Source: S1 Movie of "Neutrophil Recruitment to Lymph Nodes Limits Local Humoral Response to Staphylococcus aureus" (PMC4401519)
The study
The authors inject adjuvant or Staphylococcus aureus under the skin near the inguinal lymph node of mice, film immune cells in the living animal by two-photon microscopy, and test what neutrophils do to the node's antibody response.

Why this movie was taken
It is part of the first description of the node after complete Freund's adjuvant (CFA), used as a comparison for S. aureus. The mouse is LysM-GFP, injected with CFA 2 h before imaging. Green: GFP, strong in neutrophils and weaker in other myeloid cells. Red: B cells dyed with CMTPX, transferred 24 h before imaging. Gray (may look pinkish): blood vessels, intravenous Evans Blue. Blue: collagen fibers, second harmonic signal. Two panels: left, wider field, scale bar 100 µm; right, closer field with blood vessels, scale bar 50 µm. Depth (Z) 50 µm. Each panel has its own clock, 0 to about 58 min; frame interval is not stated. It is unclear whether both panels show the same region. No control panel.

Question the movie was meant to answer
Where are the green cells relative to the blood vessels and surrounding tissue, how do they move, and do their number and position change over the hour?

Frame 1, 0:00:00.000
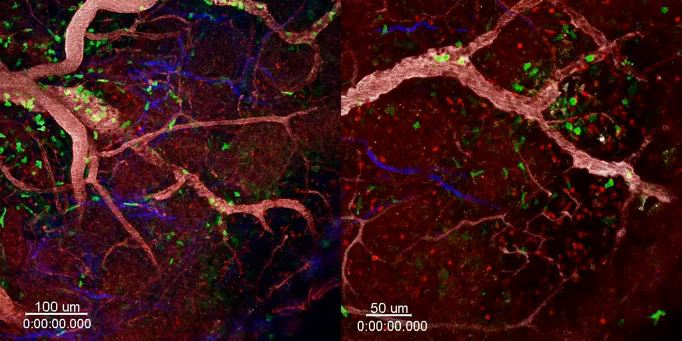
The inguinal lymph node samples lymph draining from the skin and also recruits cells from blood. Lymphocytes normally enter through high endothelial venules, and B cells move on into follicles. Neutrophils are scarce in a resting node, but inflammation can bring them in from blood, by adhesion to venule walls and crossing into tissue, or through lymphatics from the injected skin. CFA, an oil adjuvant containing killed mycobacteria, supplies that alarm here, and the movie asks where the responding cells sit and how they move.

Two hours after CFA, the node already holds many compact, strongly GFP-positive cells, most likely neutrophils. They are unevenly distributed: many overlap a broad vessel segment beside the main trunk in the wider field, while others lie clearly outside the Evans Blue-filled vessels, around branches and in the parenchyma. The crowded segment is probably a venule with adherent neutrophils, although through 50 µm of depth, overlap cannot separate cells within the lumen from those above or below it. Dimmer, granular cells near the branches may be macrophages or other myeloid cells. Transferred B cells scatter through the tissue in the closer field, densest near the thinner vessel branches, so they have already homed to the node. One frame cannot show motion or route of entry.

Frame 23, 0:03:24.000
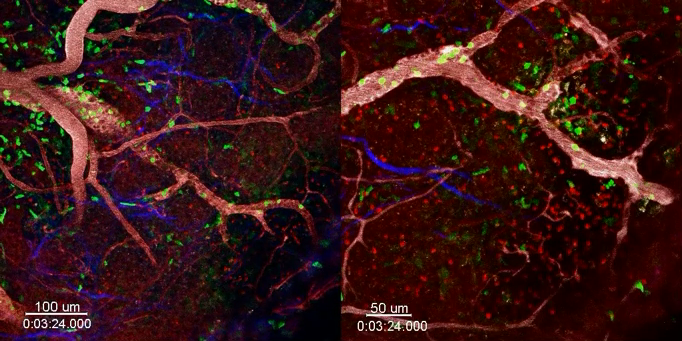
Neutrophils are now seen moving along the venules of the node, which supports adhesion to the endothelium: cells carried freely by blood would cross this field in a fraction of a second. In the closer field, one strongly GFP-positive cell passes down a side branch to its junction with the main vessel, some 50–60 µm in 3.4 min. Another creeps about 20 µm along the main vessel, and others overtake it, all heading toward the wider trunk. Venules drain into larger veins, so this is probably downstream travel, by crawling or slow, interrupted rolling.

The wider part of that vessel carries clearly more GFP-positive cells than at the start, so adhesion is probably outpacing departure there, although small depth shifts bring some fine vessels in and out of view. Outside the vessels, the cluster beside the junction largely holds its place, while a cell farther out stretches and migrates. No cell is clearly seen crossing the wall.

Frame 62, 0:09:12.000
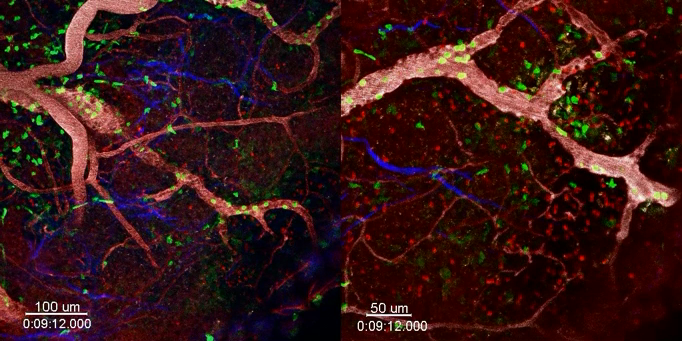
Neutrophils that can be followed along the venule are crawling: in the closer field one advances smoothly along the main vessel for about 35 µm in 5 min (some 7 µm/min), far below typical rolling speeds of micrometres per second, and another covers about 20 µm. Both head toward the wider trunk, while a cell at a side-branch fork pauses. Other GFP-positive cells appear on the vessel at a single time point and are gone at the next, so some neutrophils are probably still rolling or only briefly tethered. In inflamed high endothelial venules of the omentum, neutrophils roll, crawl and arrest, and blocking Mac-1 removes arrest and crawling (PMC4785224); adhesion molecules are not tested here.

Recruitment looks like turnover with a net gain: new cells appear at the far end, cells remain crowded at the junction upstream of the trunk, and in the wider field a venule gains a string of GFP-positive cells. Dark gaps in the Evans Blue of a side branch probably mark unlabelled leukocytes. Outside, the perivascular cells beside the side branch begin to close on one another and occupy about twice their earlier area by 9 min, while an elongated cell migrates through tissue. No crossing is resolved.

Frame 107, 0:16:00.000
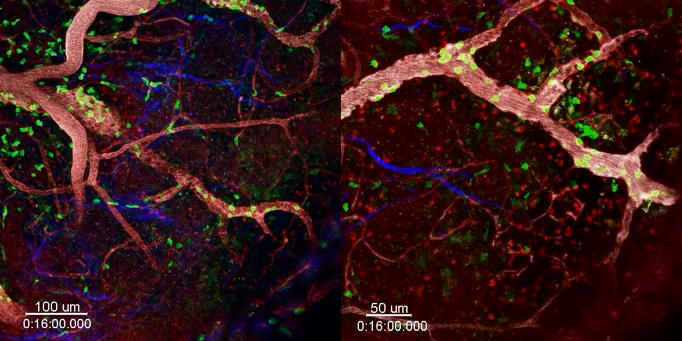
Neutrophils outside the venule are now gathering into a tight group. In the closer field, GFP-positive cells beside the wall, only just touching at 9 min, become one bright, lobed mass by about 11 min, and it persists to 16 min. The mass covers about half as much area again as at 9 min, so further cells have probably joined it, though spreading or cells stacked in depth would also enlarge it. It sits beside granular, possibly macrophage-like cells. In damaged tissue elsewhere, neutrophils aggregate through attractants they release themselves, notably LTB4 (PMC7372224); here the signal is untested.

Inside the vessel, adhesion continues in waves. A burst of cells appears near 10 min and partly clears within half a minute, but the closer-field venule still ends the interval with about a third more adherent cells. The far segment stays populated as individual cells change position, while the stretch upstream of the main junction fills and then partly clears. New GFP-positive cells line the side branch by 16 min. In the wider field, the crowded venule stays occupied, and elongated cells lie along collagen strands, which may guide their migration. Some wall-hugging cells lie close to the cluster, but no crossing is resolved, so its source remains open.

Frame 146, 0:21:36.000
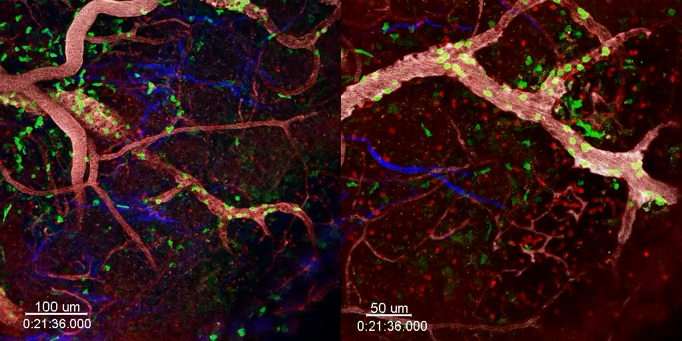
A neutrophil now appears to leave the blood. At the far end of the closer-field venule, one GFP-positive cell lies against the wall in the angle between two vessel arms from about 16.6 min and stretches along it. At about 17.7 min it pushes a process beyond the Evans Blue-filled lumen; the outer part grows while the part overlapping the lumen shrinks, and by about 19.2 min the whole cell lies outside, curved around a granular, possibly macrophage-like cell. This takes roughly two minutes, and the growing process with a shrinking remainder is the shape expected of transmigration; B cells crossing node venule endothelium elsewhere take 3.0 ± 2.2 min (PMC9715433). The wall itself is not labelled and depth is projected, so a cell already outside and sliding from beneath the vessel could look similar. Perivascular macrophages are known to promote neutrophil exit in inflamed skin, which may explain why it emerges here. At 21.6 min it is still beside the wall, more compact.

The earlier perivascular cluster persists and changes shape without dispersing. Inside the venule, one cell crawls about 20 µm toward the wider trunk, at 3–4 µm/min. The side branch and stretches near the main junction carry more adherent cells than at 16 min, and the wider-field venule stays occupied, so recruitment continues.

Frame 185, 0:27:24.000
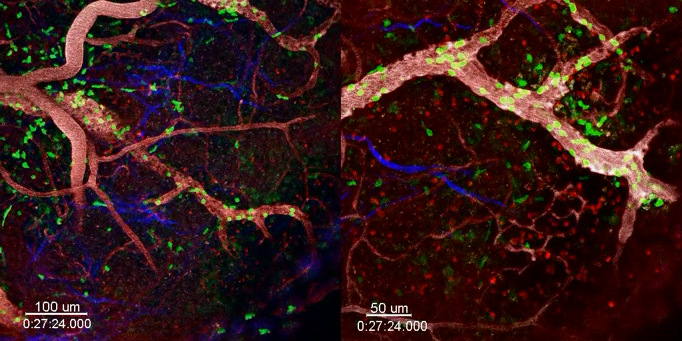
Adhesion is outpacing departure along the closer-field venule, which carries roughly a quarter more GFP-positive cells at 27 min than at 21.6 min. The stretch between the side branch and the far junction becomes more densely lined, and the stretch leading toward the main junction also gains cells. A group appears mid-vessel at about 25 min and is spread out a minute later, so cells probably arrive in batches and then crawl apart. The narrow neck below the side branch has also widened, to about 20 µm from about 12 µm at 9 min, while the wide end has hardly changed; local dilation would slow flow near the wall and favour arrest, though a depth shift could contribute. The endothelium there may also display more adhesion molecules or chemokine, which is not measured. The wider-field venules stay occupied without a clear gain, so the rise may be local.

Outside the wall, the perivascular cluster loosens: the compact mass resolves into separate lobes from about 25 min, and by 27 min one elongated cell, overlapping a fine vessel, points away from it. Its neutrophils may be starting to disperse, although overlap in depth could change its outline. The far-end group stays beside the wall and grows back to somewhat more than its size at 19 min. Close as the intravascular cells are, none is seen crossing in this interval.

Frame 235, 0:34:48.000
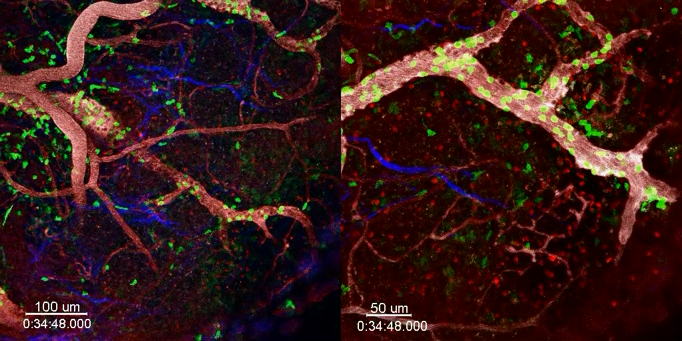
Neutrophils keep accumulating on the closer-field venule, which gains several more cells, and the far-end perivascular group grows with them. At about 28 min a second GFP-positive cell lies outside the lumen beside the first, next to the granular cells. From about 29.5 min several cells at this spot overlap the vessel edge as one pale mass, and at about 33–34 min another cell separates from it on the tissue side. The area lying clearly outside rises by about a third. Repeated exit at one site would explain this, as would cells shifting back and forth along or beneath the wall; the second cell is hidden again by the overlapping mass after 29 min, so it cannot be followed. Neutrophils entering nodes after influenza vaccination also gather at hotspots in the walls of high endothelial venules (PMC6881817).

In the wider field, the crowded segment beside the trunk gains only about two cells on ten, while the adjacent smooth, winding vessel stays almost free of adherent cells. That vessel is probably an artery; selectins and chemokines are typically displayed by venular endothelium, though neither is measured here. Dark, cell-sized gaps in the crowded segment suggest unlabelled leukocytes also adhere there. GFP-positive cells string out along the closer-field side branch. The side-branch cluster is compact again from about 28 min, after its one elongated neighbour moves off, so most of its cells are retained.

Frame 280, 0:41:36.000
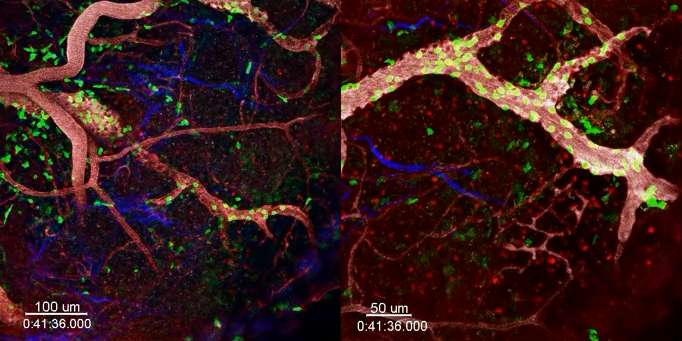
Adhesion has approached a balance while neutrophils move out into tissue. The venules in both fields end about as densely lined as at 35 min. In the closer field, one GFP-positive cell stays almost fixed on the wall for over 6 min while others shift around it, so firmly arrested and crawling neutrophils share the same endothelium. Several gather at the far junction from about 39 min. The smooth, winding vessel of the wider field still holds almost none.

In the wider field, a neutrophil appears to leave a second venule. From about 34.7 min an elongated GFP-positive cell overlaps that venule's lumen, slides across its edge, and by about 36 min lies entirely outside; it then migrates away as a straight rod at roughly 10–12 µm/min. This is the sequence expected of exit, although a tissue cell passing over or under the vessel would look the same.

The far-end perivascular group separates into individual cells at about 36–38 min, then draws together again into a compact mass. The part lying clearly outside grows by about half, while the pale part overlapping the lumen shrinks. Continued exit with retention by local attractants would produce this exchange, but cells could also be shifting in depth. The cluster near the side branch likewise persists.

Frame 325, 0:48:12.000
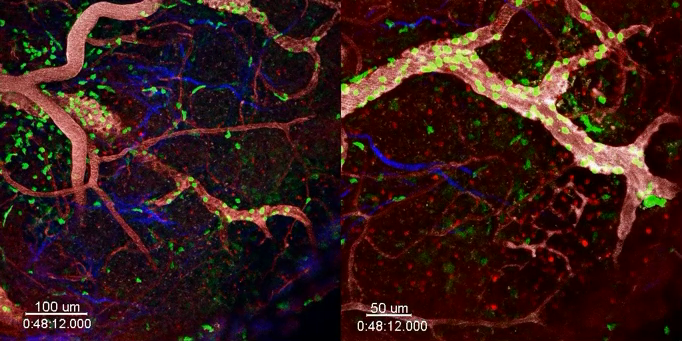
Neutrophils on the closer-field venule have largely stopped crawling. Most wall cells now barely shift over a minute (about three quarters move slower than 1.5 µm/min, against a third around 10 min), while the total on the wall stays level. Firm arrest, or crowding that blocks free endothelium, would explain this. The cells are still unevenly spread: the group at the far junction thins from about six to two or three, while the stretch around the main junction is lined somewhat more densely. In the wider field, the crowded segment stays full and the smooth, winding vessel nearly bare, as expected for venule-selective adhesion.

Outside, neutrophils migrate while those in groups are retained. The rod-shaped cell that left the wider-field venule reaches a collagen strand, turns and follows it for about 50 µm at some 14 µm/min, so the fibre probably guides it. In the closer field, another rod travels about 60 µm in 5 min (some 13 µm/min) beside a fine vessel, along it or inside it. By 47–48 min elongated cells also lie along the outer wall of the wide end, perhaps crawling beneath the venule's sheath. One cell outside the opposite wall comes to overlap the lumen, a reminder that depth can mimic crossing.

The far-end cluster enlarges by about a third as the pale cells overlapping the lumen beside it dwindle, which fits exit but also rearrangement in depth.

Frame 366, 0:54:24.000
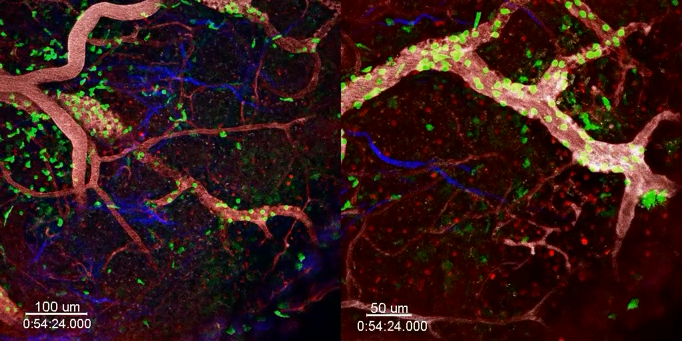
A neutrophil again appears to leave a venule. In the closer field, a thin, elongated GFP-positive cell overlaps the lumen near the main junction at about 52 min, its tip passes beyond the wall at about 53 min, and by 54 min the whole cell lies outside as a straight rod. It passes the edge in about a minute. It lines up with a fine vessel that meets the venule there, so it may instead be travelling along or inside that vessel, or crossing the venule in depth; Evans Blue does not mark the wall and cannot decide.

Neutrophil arrest at the far junction proves reversible: from two or three GFP-positive cells at 48 min, the junction refills to about six by 53–54 min. Its earlier thinning was therefore a passing gap in turnover rather than a lasting shift downstream. Elsewhere the lining stays about as dense, most cells still hardly move, and the wider field's smooth vessel remains almost bare, so adhesion looks close to steady state.

Beside that junction, the paler cells overlapping the lumen next to the far-end cluster are two or three at 50–51 min but gone by 53–54 min, while the cluster ends with a ragged edge of small lobes but little change in total area. They may have joined it, crawled away or detached. The ragged outline suggests actively protruding cells. The side-branch cluster also persists.

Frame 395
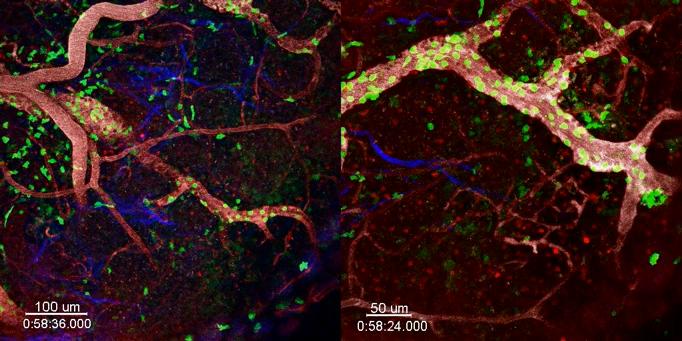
Neutrophils end the hour mostly arrested on the venule wall, with slow turnover, while those outside remain motile. The closer-field venule stays full. The rod-shaped cell that moved off near the main junction shifts a further 15 µm or so in 4 min, consistent with migration away through tissue or along the fine vessel. At the side-branch cluster, an elongated neighbour shortens and draws against the group, consistent with continued local attraction.

The far-end cluster enlarges by about a fifth over these four minutes. A few GFP-positive cells still overlap the lumen beside it, but fewer than at 54 min, so some may have joined from the wall; spreading of cells already outside would also enlarge it.

Across the hour, the closer-field venule went from fewer than ten GFP-positive cells to about fifty, most of the gain coming before 35 min, while the wider field's smooth, probably arterial vessel stayed nearly bare. This supports venule-selective recruitment from blood. Three cells were followed from overlapping a lumen to lying outside it, and the far-end cluster appeared and grew beside one of those places, so exit into tissue is likely. The unlabelled wall and projected depth keep it short of proof, lymphatic entry remains possible for other cells, and without a control the movie cannot show how much CFA caused.

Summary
An inflamed node recruits neutrophils from blood when its venules arrest passing cells, which then crawl and may cross into tissue. Two hours after CFA, strongly GFP-positive cells, most likely neutrophils, already occupied tissue and one crowded wider-field venule, but the closer-field venule held fewer than ten. It carried about 30 by 16 min, about 40 by 27 min and about 50 by 35 min, then gained little. Early on, cells crawled a few micrometres per minute, mostly toward the wider trunk; by 48 min about three quarters hardly moved.

Outside, neutrophils near the side branch drew into a cluster by about 11 min. At the far end, one cell passed from the lumen edge to the outside at 17–19 min, and a cluster grew there to about four times that cell's area by 58 min. Two more cells slid off venules at 35–36 and 52–54 min and migrated away as rods; the first then followed a collagen strand. B cells stayed scattered through the tissue.

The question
The movie answers much of it. GFP-positive cells lie along venules, in perivascular clusters and scattered through tissue, some along collagen. Those on venules crawl, slow and arrest; those outside migrate singly or stay in groups that change shape.

Number and position clearly change in the closer-field venule: compare 0, 16, 27 and 35 min. One wider-field venule gains a string of cells in the first quarter hour, while the crowded one gains little. Bright cells outside wider-field vessels increase by roughly half, especially beside the trunk, though a depth shift could add to this. Three apparent exits are seen, but the vessel wall is unlabelled and depth is projected, so crossing is likely rather than proven.

Exit is sparse: in the study's S. aureus movie, covering the same hour after injection, neutrophils spread out from the venules and fill the nearby tissue. A node filmed after laser damage also has GFP-positive cells on its venules from the start, so adhesion alone is not specific to CFA, and there is no untreated control.

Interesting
1. Neutrophils slow as the venule fills. The slowing is measured; its cause is a guess: a shift to firm arrest, crowding, or slower flow. In inflamed omental venules the step from crawling to arrest needs E-selectin (PMC4785224). Test: block E-selectin or Mac-1 during imaging, and measure flow.

2. The far-end cluster forms where a cell seemed to exit, beside granular, possibly macrophage-like cells, and grows as cells overlapping the adjacent lumen dwindle. It could be an exit hotspot, a swarm held by attractants, or both. Clustering is certain, its source only likely. Test: label endothelium and basement membrane, track photoconverted intravascular neutrophils in depth, deplete macrophages, or block the LTB4 receptor.

3. The closer-field venule widens locally: its neck goes from about 12 µm at 9 min to nearly 30 µm at the end, while the wide end stays near 28 µm. Dilation would slow flow near the wall and favour arrest. I am fairly confident of the apparent widening, less so of dilation, because fine vessels also change, suggesting a depth shift. Test: measure diameter and flow in full depth stacks, with vehicle-injected controls.

4. The wider field's smooth, winding vessel stays almost bare beside a crowded venule. It is probably an artery, whose endothelium lacks the adhesion signals; faster flow could contribute. Test: label smooth muscle, PNAd and selectins.

